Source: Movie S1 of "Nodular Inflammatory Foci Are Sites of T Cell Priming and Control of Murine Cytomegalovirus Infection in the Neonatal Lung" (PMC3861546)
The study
The authors infect newborn C57BL/6 mice through the airway with fluorescent reporter MCMV and study where the virus goes and how immune cells respond in the lung, including in clusters of infected cells with immune infiltrate that they call nodular inflammatory foci.

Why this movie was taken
Mice received 5×10^4 PFU of one of two viruses, then 4–5 days later 5×10^6 naive OTI CD8+ T cells by intraperitoneal injection. Lung slices (400 µm) were imaged live by 2-photon microscopy 1 day after transfer. Left: MCMV-2D. Right: MCMV-3D, which also encodes SIINFEKL, the peptide OTI T cells recognise. Red: infected cells (mCherry). Green: OTI T cells (GFP). Blue: second harmonic generation (SHG). Z-stacks were taken every 20–30 s; a clock is printed. Scale bar 20 µm. The first and last frames show different fields and playback labels (5 and 10 fps), so there is probably more than one scene.

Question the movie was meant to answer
Where are the transferred T cells, and how do they behave, in lungs infected with each virus?

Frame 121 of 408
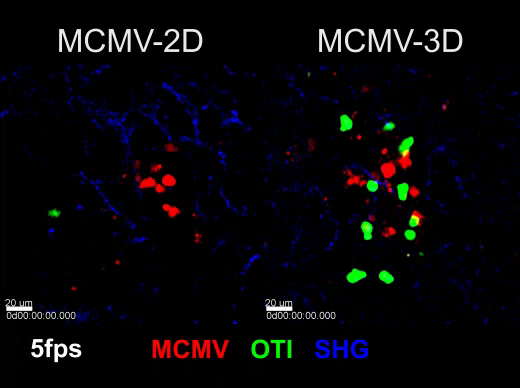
In these newborn lungs, MCMV has produced small clusters of infected cells, and the OTI CD8+ T cells are gathered around the cluster whose virus supplies their antigen. The infected cells make mCherry from the viral genome, while second harmonic signal from fibrillar collagen traces parts of the lung's supporting framework. OTI cells carry a single T cell receptor that recognises SIINFEKL on the MHC class I molecule H-2Kb. Naive CD8+ T cells mostly recirculate through blood and lymphoid organs; recognition of peptide normally makes them slow down, form contacts and become activated. Comparing MCMV-3D with MCMV-2D therefore asks whether antigen, beyond infection and inflammation, determines where these cells stay and how they move.

At time zero, about ten OTI cells lie among or near the MCMV-3D-infected cells. At least two overlap mCherry signal, which suggests contact, though depth projection could also superimpose them. Some are rounded and others elongated, so they may differ in motility. The MCMV-2D focus also contains infected cells, but only one dim OTI cell lies nearby, well outside the cluster. This fits antigen-dependent recruitment or retention, but one field per virus cannot establish it. Small mCherry fragments may be debris from dying infected cells, material taken up by phagocytes, or parts of cells cut by the imaging volume.

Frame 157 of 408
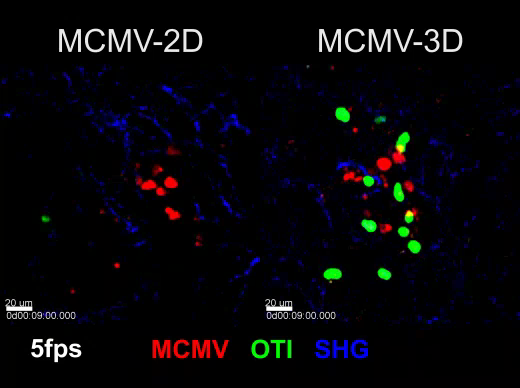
Most OTI cells at the MCMV-3D focus are holding their positions among the infected cells, as expected of CD8+ T cells engaged with antigen. Over 9 minutes, after allowing for slight tissue drift, most shift only a few micrometres while still changing shape, so they are alive and probing. The two cells overlapping mCherry keep the same partners throughout, which strengthens the case for stable contact, probably T cell receptor signalling holding integrin-based adhesion. Another cell shortens and extends toward a neighbouring infected cell.

Arrest is not universal: a cell at the outer edge crawls about 22 µm away from its neighbour by 7.5 minutes, then turns and has come back about 8 µm by 9. At roughly 3 µm/min it is slow beside the roughly 10 µm/min typical of naive T cells in lymph nodes. One cell brightens within 3 minutes beside the focus, probably entering the imaged depth.

The lone cell near MCMV-2D drifts several micrometres farther from its focus. Because it is slow too, low speed alone cannot prove antigen recognition. The main infected cells retain mCherry, so no killing is evident.

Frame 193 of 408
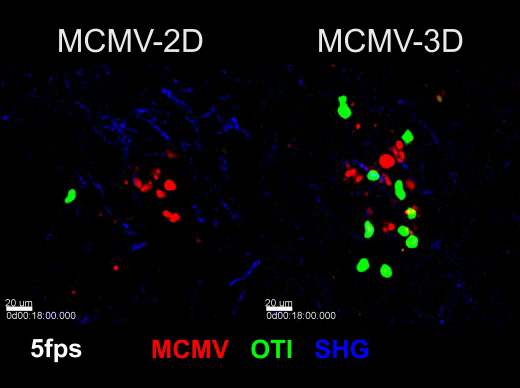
Antigen-linked holding at the MCMV-3D focus is firm for some OTI cells and temporary for others. One of the two cells overlapping mCherry loses that overlap after 12 minutes and rounds up just beyond its infected partner. A faint GFP strand still links it to the partner until about 15 minutes, probably a trailing process that lets go last, so this contact was less stable than I suggested. The other pair still overlaps at 18 minutes, long enough for sustained T cell receptor signalling, which this movie does not measure.

Most neighbours stay within the focus while reshaping. The wandering edge cell keeps crawling back, about 21 µm more, then settles near its neighbour by 15 minutes, perhaps confined by local chemokine or adhesion cues.

Near MCMV-2D, the lone OTI cell turns, brightens, elongates and travels about 25 µm toward the focus, mostly after 12 minutes. It is clearly motile, but its direction could be inflammatory attraction or random search. Large infected cells retain mCherry in both fields, so killing remains unseen.

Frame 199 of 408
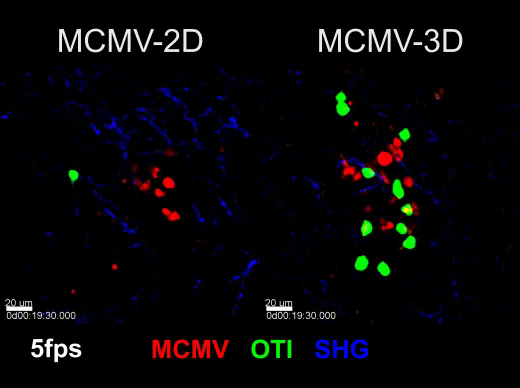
The contrast between the foci is now one of movement: the OTI cell near MCMV-2D is crawling at full speed, while those around MCMV-3D are nearly arrested. Over 90 seconds, after allowing for tissue drift, the lone cell travels about 15 µm, or 10 µm/min, typical of unrestrained T cells searching in lymph nodes. It ends with a tapered rear, probably the uropod, the contractile trailing end of a polarised T cell. Its path now skirts the focus rather than closing in, which weakens the attraction reading I raised earlier and favours search.

At MCMV-3D, the OTI cells shift by only a few micrometres and mainly reshape, including the edge pair, which stays together. On the opposite edge, one cell holds a dumbbell shape, a small lobe joined to a larger body by a narrow neck. It is probably squeezing a part of itself through a gap, though a dividing cell or a second cell behind it cannot be excluded. In the persistent contact, the mCherry overlap shifts from the OTI cell's margin toward its middle; the partners may be sliding over each other in depth. This fits antigen-driven arrest, but one comparison cell is thin evidence. The large infected cells remain intact.

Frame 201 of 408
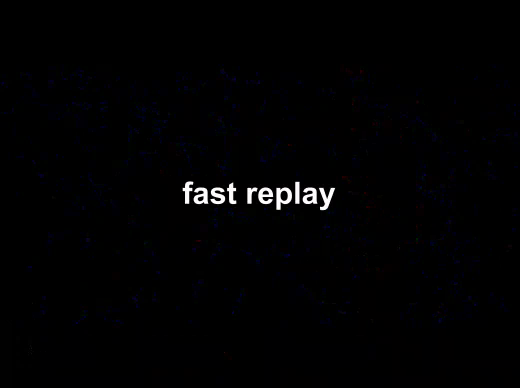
The lung tissue is not shown here: a title card announces a fast replay, so the loss of OTI cells and mCherry is an edit, not cell departure or death. If the replay shows the same foci, it can make the contrast in movement easier to see but adds no new cells or independent evidence.

The recording so far, ending at 19.5 minutes, supports antigen-linked accumulation and confinement of OTI cells around MCMV-3D-infected cells, with one persistent apparent contact and others that shift or break. The absence of visible killing says little about whether these T cells can kill. Naive CD8+ T cells usually need a day or more after activation to build up cytotoxic granules, and in other MCMV studies even effector cells kill only a few infected cells per day, so 20 minutes could easily miss it.

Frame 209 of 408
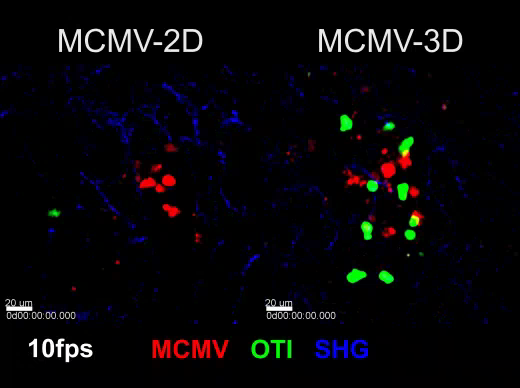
The same two foci are back at time zero: ten OTI cells sit in and around the MCMV-3D focus, two of them overlapping mCherry, and one dim cell lies away from the MCMV-2D focus. This is therefore a replay, and the reappearance of the cells is neither a second wave of recruitment nor independent evidence.

The starting layout does show that the OTI cells had gathered before imaging began, within a day of transfer, so the movie records how they behave there but not how they arrived. In other work, naive T cells enter non-lymphoid tissues unusually freely in newborn mice, so priming inside the lung is possible, as is priming in a lymph node.

Several OTI cells touch no visible infected cell, and the edge pair lies roughly 35 µm from the nearest bright one. Unlabelled dendritic cells or macrophages may be cross-presenting SIINFEKL to them, or chemokines may hold them nearby.

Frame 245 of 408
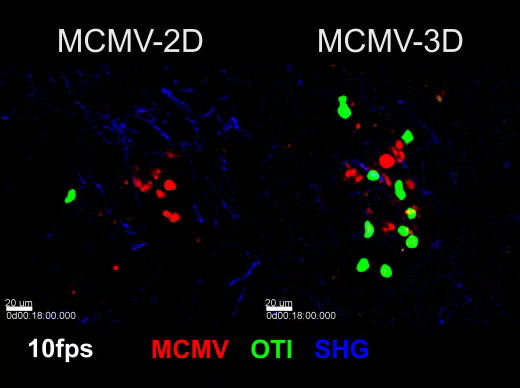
The replay covers the same 18 minutes, so the OTI cells around MCMV-3D are repeating their antigen-linked confinement, not adding evidence for it. Some details are clearer. When the upper contact breaks between 12 and 15 minutes, GFP withdraws and a small mCherry body stays where the overlap had been. The T cell, or a trailing part of it, therefore probably lay against the infected cell and had not engulfed that material. The smaller bodies exposed could be lobes or fragments of the infected cell, which is too ambiguous to call killing.

The focus also exchanges cells in view: the faint OTI cell at its upper border fades by 12 minutes and is gone by 15, probably having left the imaged depth. Two OTI cells lower in the focus close up and appear to touch by 15 minutes, perhaps sharing an antigen-presenting cell. In other work, activated T cells also adhere through LFA-1 and ICAM-1.

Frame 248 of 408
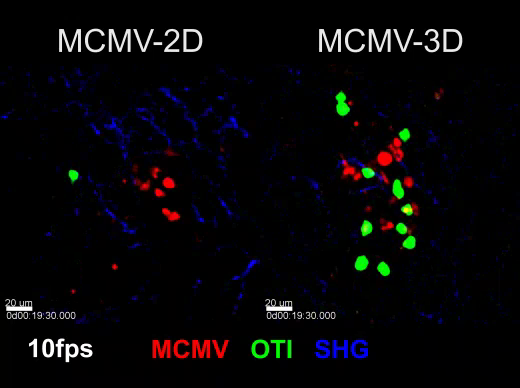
The OTI cells held around the MCMV-3D focus are arrested but still sampling their surroundings, while the cell near MCMV-2D crawls steadily past its focus. This replays minutes 18 to 19.5, so it refines the earlier reading without adding evidence. The MCMV-2D cell advances roughly 4–6 µm in every 30 s step with its tapered rear trailing, as expected of continuous actin-driven crawling with rear contraction.

At MCMV-3D, one of the two lower OTI cells that lie close together stretches toward a tiny stationary body at 19 minutes, then rounds up by 19.5 with that body left in place. This looks like a brief membrane probe. Because the body appears in both the GFP and mCherry channels, it may be autofluorescent material or cell debris rather than an infected cell.

The persistent contact keeps its mCherry overlap, and the large infected cells remain intact.

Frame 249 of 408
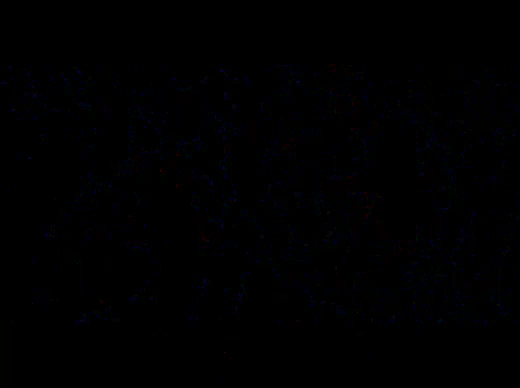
The OTI cells and infected cells have not changed here: the picture cuts to black between scenes, taking the clock and labels with it, so the loss of GFP and mCherry is an edit rather than cell death or departure. The faint residue carries no information about the tissue.

The last view of these foci, at 19.5 minutes, leaves about ten OTI cells around the MCMV-3D-infected cells, the same as at the start, or eleven if the dumbbell-shaped one at the edge is really two. One cell entered the imaged depth and one faint cell left it, so the cluster was held rather than visibly growing or dispersing. Near MCMV-2D, a single OTI cell was still crawling outside the focus. Antigen-linked retention remains the best explanation, but it rests on one focus per virus. If the next scene shows different foci, a similar contrast there would be the first independent support; a reversed one would point to local variation between foci.

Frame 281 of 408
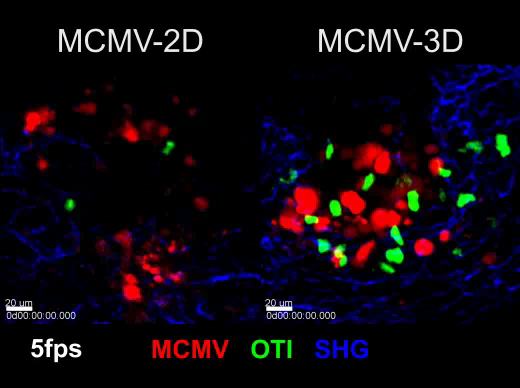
A second pair of foci shows the same contrast, so the link between antigen and OTI accumulation no longer rests on one focus per virus, though these may come from the same animals. About fifteen bright OTI cells and several dim ones lie in and around the MCMV-3D focus, against two near MCMV-2D. At least three touch or overlap mCherry-bearing cells or fragments, fitting recognition of SIINFEKL.

One MCMV-2D OTI cell lies only about 12 µm from an infected cell, so cells without matching antigen can get close; the difference may be in how many stay. However, the MCMV-3D focus is also denser, with large infected cells up to about 20 µm across, whereas MCMV-2D infection is scattered and partly fragmentary. Heavier local infection, with more chemokine, could therefore add to recruitment. Two OTI cells in collagen-rich tissue beside the MCMV-3D focus, one about 50 µm from visible infection, may be arriving or held by unlabelled cells. The clock is at zero, so movement is untested.

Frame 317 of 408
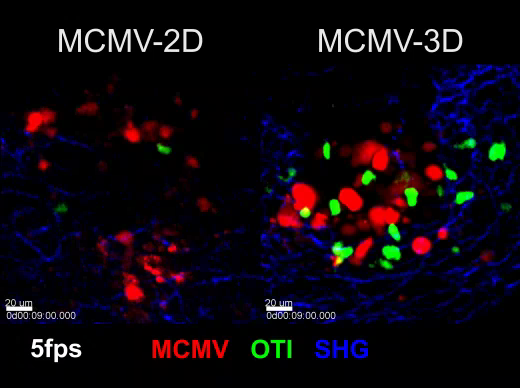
Antigen-linked holding recurs at the second MCMV-3D focus: over 9 minutes, after allowing for drift, most OTI cells stay within a few micrometres while changing shape. Within that confinement, one OTI cell tests the same infected cell again and again. It loses its overlap by 1.5 minutes, returns to touch it at about 3.5–4, backs off by roughly 6 µm, and touches it once more at 8–8.5. By 9 it is leaving, with a thin process still pointing back, probably its trailing end. Such repeated short visits fit weak or intermittent antigen recognition, or a cell penned in by local cues. Another cell shifts several micrometres and rounds up over a large infected cell. Within about 1.5 minutes, a third joins an OTI cell at a small mCherry-bearing body, perhaps drawn to the same antigen source or adhering to its neighbour.

The two MCMV-2D cells are also slow here. One reshapes but stays about 12 µm from an infected cell; the other moves about 8 µm, mostly early, and dims, probably moving in depth. The difference in numbers therefore repeats more clearly than the difference in speed, so local adhesion or inflammation may slow cells without antigen. The large infected cells remain intact.

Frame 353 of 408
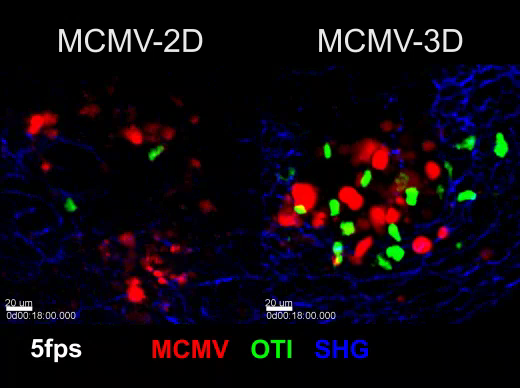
OTI cells at the second MCMV-3D focus remain confined, but some trade partners, so the cluster persists while individual contacts come and go. One of the cells gathered at the small mCherry-bearing body stretches away from it after about 11 minutes and by 18 sits about 15 µm off, overlapping a faint mCherry cell that may lie at another depth. It may be the late arrival or an original occupant, since they overlapped too closely to follow, but at least one stays behind, so the meeting was temporary.

The cell that had revisited its infected neighbour instead crawls about 15 µm to another OTI cell, touches it from about 13 to 15.5 minutes, then pulls back, thin and dimmer, by 18. Such contacts could reflect LFA-1 adhesion or simple crowding. By contrast, the cell over the large infected cell keeps its overlap and flattens along that cell's margin, probably a more stable, antigen-driven contact.

Both MCMV-2D cells shift only about 5–8 µm; one briefly stretches a process to the edge of an infected cell at 13 minutes, and the dim one brightens again, supporting movement in depth. Speed still separates these foci poorly, and large infected cells remain intact.

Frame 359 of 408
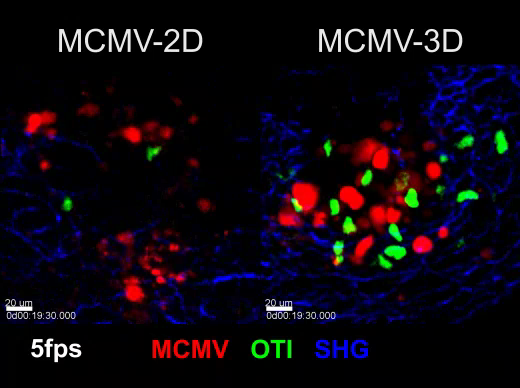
OTI cells around the second MCMV-3D focus are still held in place while remodelling their membranes, the pattern expected when adhesion or antigen signalling restrains travel but actin stays active. Over 90 seconds most shift by only 2–3 µm. The cell over the large infected cell turns and slides a few micrometres along its partner's margin without letting go. The one overlapping the faint mCherry cell puts out several short processes by 19 minutes, then draws most of them in, probably local probing. By 18.5 minutes, the thin, dim cell that had left its neighbour has shortened into a small rounded body near its former upper end; it may be retracting a process or partly leaving the imaged depth.

Near MCMV-2D, both OTI cells barely move once tissue drift is allowed for, though one changes from elongated to forked. They too can probe while staying put, so neither arrest nor probing is specific to antigen here; accumulation remains the clearer difference. Large infected cells stay intact in both foci.

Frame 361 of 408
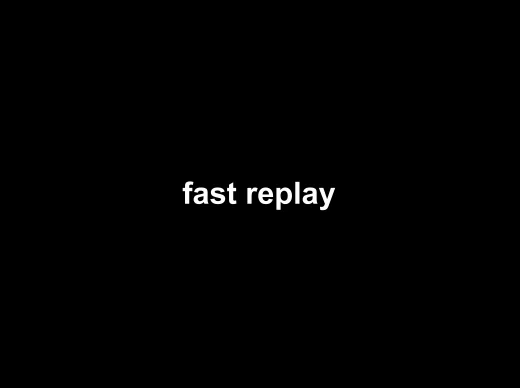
The lung is replaced by a card announcing a fast replay, so the OTI cells and infected cells have not departed or died. The second recording ends at 19.5 minutes with much the same populations as at its start: about thirteen bright OTI cells and several dim ones around MCMV-3D, against two near MCMV-2D.

In both pairs of foci, then, the antigen-bearing site holds many more T cells, while individual contacts form and break. Local division probably explains little of this difference, because naive CD8+ T cells usually need about a day of activation before first dividing, and no completed division was seen, though one dumbbell-shaped cell ended the first recording unresolved. Recruitment followed by antigen-dependent retention fits better, although heavier infection at the second MCMV-3D focus could contribute. The coming replay, if it shows the same fields, can clarify movement but cannot separate these causes.

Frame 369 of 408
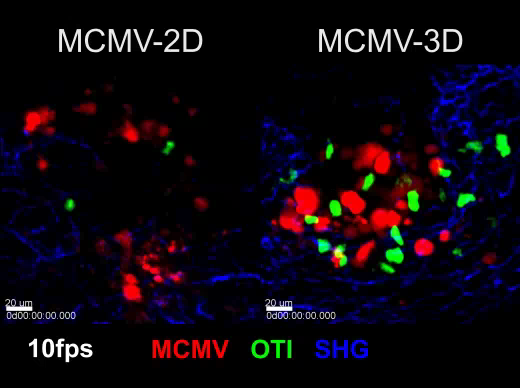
The infected cells and OTI cells are back at time zero in the second pair of foci, so this replay shows neither new recruitment nor a third independent comparison. OTI cells were already among the MCMV-3D-infected cells when recording began: one is wedged between infected cells with its margin overlapping mCherry, another touches an infected cell at the upper edge, and GFP surrounds part of the small mCherry-bearing body. Many others touch no bright infected cell.

That may reflect how antigen is displayed. In other work, the MCMV protein m152 traps peptide-loaded MHC class I inside the infected cell, while m04 and m06 largely cancel each other (PMC10749961). If these viruses retain m152, uninfected phagocytes cross-presenting SIINFEKL could hold OTI cells between infected ones, although that work favours infected antigen-presenting cells as the main primers in lymph nodes. No phagocyte is labelled here. One faint, speckled body in the focus carries both GFP and mCherry signal and may be an autofluorescent phagocyte or debris, so my count of dim OTI cells could be slightly high.

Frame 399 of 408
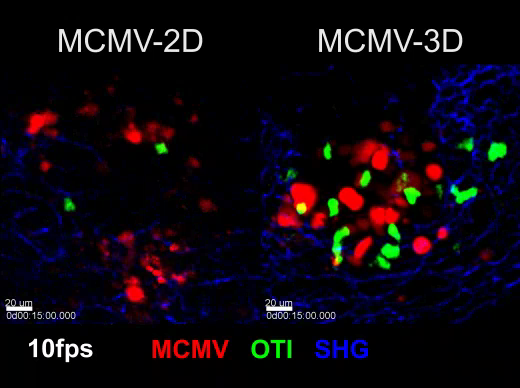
The OTI cells at MCMV-3D are using their restraint to sample: they return to a partner several times before some swap it for another. This replay repeats the first 15 minutes, so it clarifies the order without adding evidence. The cell at the upper edge loses its overlap with an infected cell by 1.5 minutes, touches it again at about 3.5–4 and 8–8.5, and only then crawls to another OTI cell, meeting it by 13. The infected cell it left keeps its mCherry and shape, so no killing followed these visits. At the small mCherry-bearing body, OTI cells overlap from about 1.5 minutes, and one stretches away after about 11, leaving GFP behind on the body.

The wedged cell instead rounds up over the large infected cell until mCherry overlaps nearly all of it, probably lying against it at another depth.

Near MCMV-2D, one cell extends toward infected cells around 10 and again at 13 minutes, when its tip reaches the edge of one, then shortens. Probing therefore does not need SIINFEKL; antigen probably matters more for whether cells accumulate and stay.

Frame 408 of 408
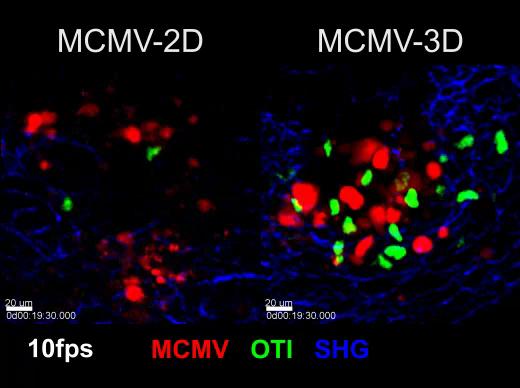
Most OTI cells stay confined to the MCMV-3D focus, yet local release from a partner does not mean leaving it. This finishes the replay, so it sharpens sequence rather than adding evidence. The thin cell at the upper edge parts from its OTI neighbour by 16 minutes, elongates, travels about 15–20 µm and rounds up by 19 within about 4 µm of the infected cell it had visited earlier. This looks more like crawling than the process retraction I suggested, though its dimming still suggests movement in depth. The cell leaving the small mCherry-bearing body separates by 17 minutes, while the wedged cell elongates along its infected partner without losing overlap.

Near MCMV-2D, both OTI cells reshape; one stays put while the other creeps about 7 µm. Across both pairs, antigen-linked accumulation is the consistent finding; slowing is not. The large infected cells remain intact. Two foci per virus cannot separate recruitment, retention and infection density.

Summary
In newborn lung, MCMV forms clusters of mCherry-expressing infected cells, and OTI CD8+ T cells gather where the virus supplies SIINFEKL. The T cell receptor's recognition of this peptide on H-2Kb normally strengthens adhesion and restrains migration.

In the first pair of foci (0–19.5 min), about ten OTI cells already lay in and around the MCMV-3D focus, against one near MCMV-2D. Most MCMV-3D cells shifted only a few micrometres while reshaping; one edge cell wandered 22 µm out and came back. One apparent contact lasted throughout; another broke between 12 and 15 min. The MCMV-2D cell was slow at first, then crawled at about 10 µm/min from 18 to 19.5 min.

In the second pair (0–19.5 min), about thirteen to fifteen bright OTI cells occupied the MCMV-3D focus, against two near MCMV-2D. One visited the same infected cell three times in 9 min before touching another OTI cell, while another stayed with its large infected cell. Both MCMV-2D cells were slow too. Large infected cells stayed intact in every focus. The replays added no independent data.

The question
The movie answers partly. Location is the clearer half: OTI cells cluster in and around MCMV-3D foci and are sparse near MCMV-2D in both pairs (frames 121 and 281, still so at 199 and 359). Two further pairs filmed 2 days after transfer (Movie S3 of the same paper) show the same imbalance. At MCMV-3D most are confined, reshape actively and make both lasting and brief apparent contacts (frames 157–199 and 317–359). Behaviour without antigen is less clear: one MCMV-2D cell crawled fast (193–199), but the other two averaged about 1.4 µm/min, within the 0.5–1.7 µm/min of most MCMV-3D cells, although one of them ended about 14 µm from its start. Three MCMV-2D cells and two foci per virus are too few to compare speeds. The clusters predate imaging, so recruitment, retention and infection density cannot be separated.

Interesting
1. Many confined OTI cells touch no visible infected cell, including the edge pair in frame 121. Antigen-presenting cells unlabelled here may hold them: in Movie S4, with CD11c+ cells labelled, such cells pack an MCMV-3D focus and one is marked as touching an infected cell and an OTI cell together. Confinement is fairly sure; its cause is still a guess, because touching does not prove presentation. Block H-2Kb–SIINFEKL, or compare hosts lacking cross-presenting dendritic cells.

2. OTI cells leave partners yet remain in the focus. One touched the same infected cell at about 0, 3.5–4 and 8–8.5 min, left for an OTI neighbour, and returned to within about 4 µm by 19 min (frames 281–359). Retention may act across the whole focus, not through one synapse. Confidence is moderate, because overlap in projection is not proof of contact. Calcium reporters, full 3D tracking and LFA-1 blockade would test this.

3. Infected cells stayed intact despite apparent contacts lasting nearly 20 min. These T cells may be too recently activated to kill, or m152 may protect their targets by retaining MHC class I. Later work adds a third possibility: naive adult T cells primed in MCMV-infected newborns became poorly cytotoxic, and even up to 250 OTI cells per focus did not lower infected-cell numbers (PMC13128127). In adult mice, T cell control of lung MCMV needed interferon-γ but not perforin (PMC6112668). Absence of visible killing is fairly sure; its meaning is not. Image for hours and on later days with a death reporter, comparing newborn-primed with adult-primed OTI cells.

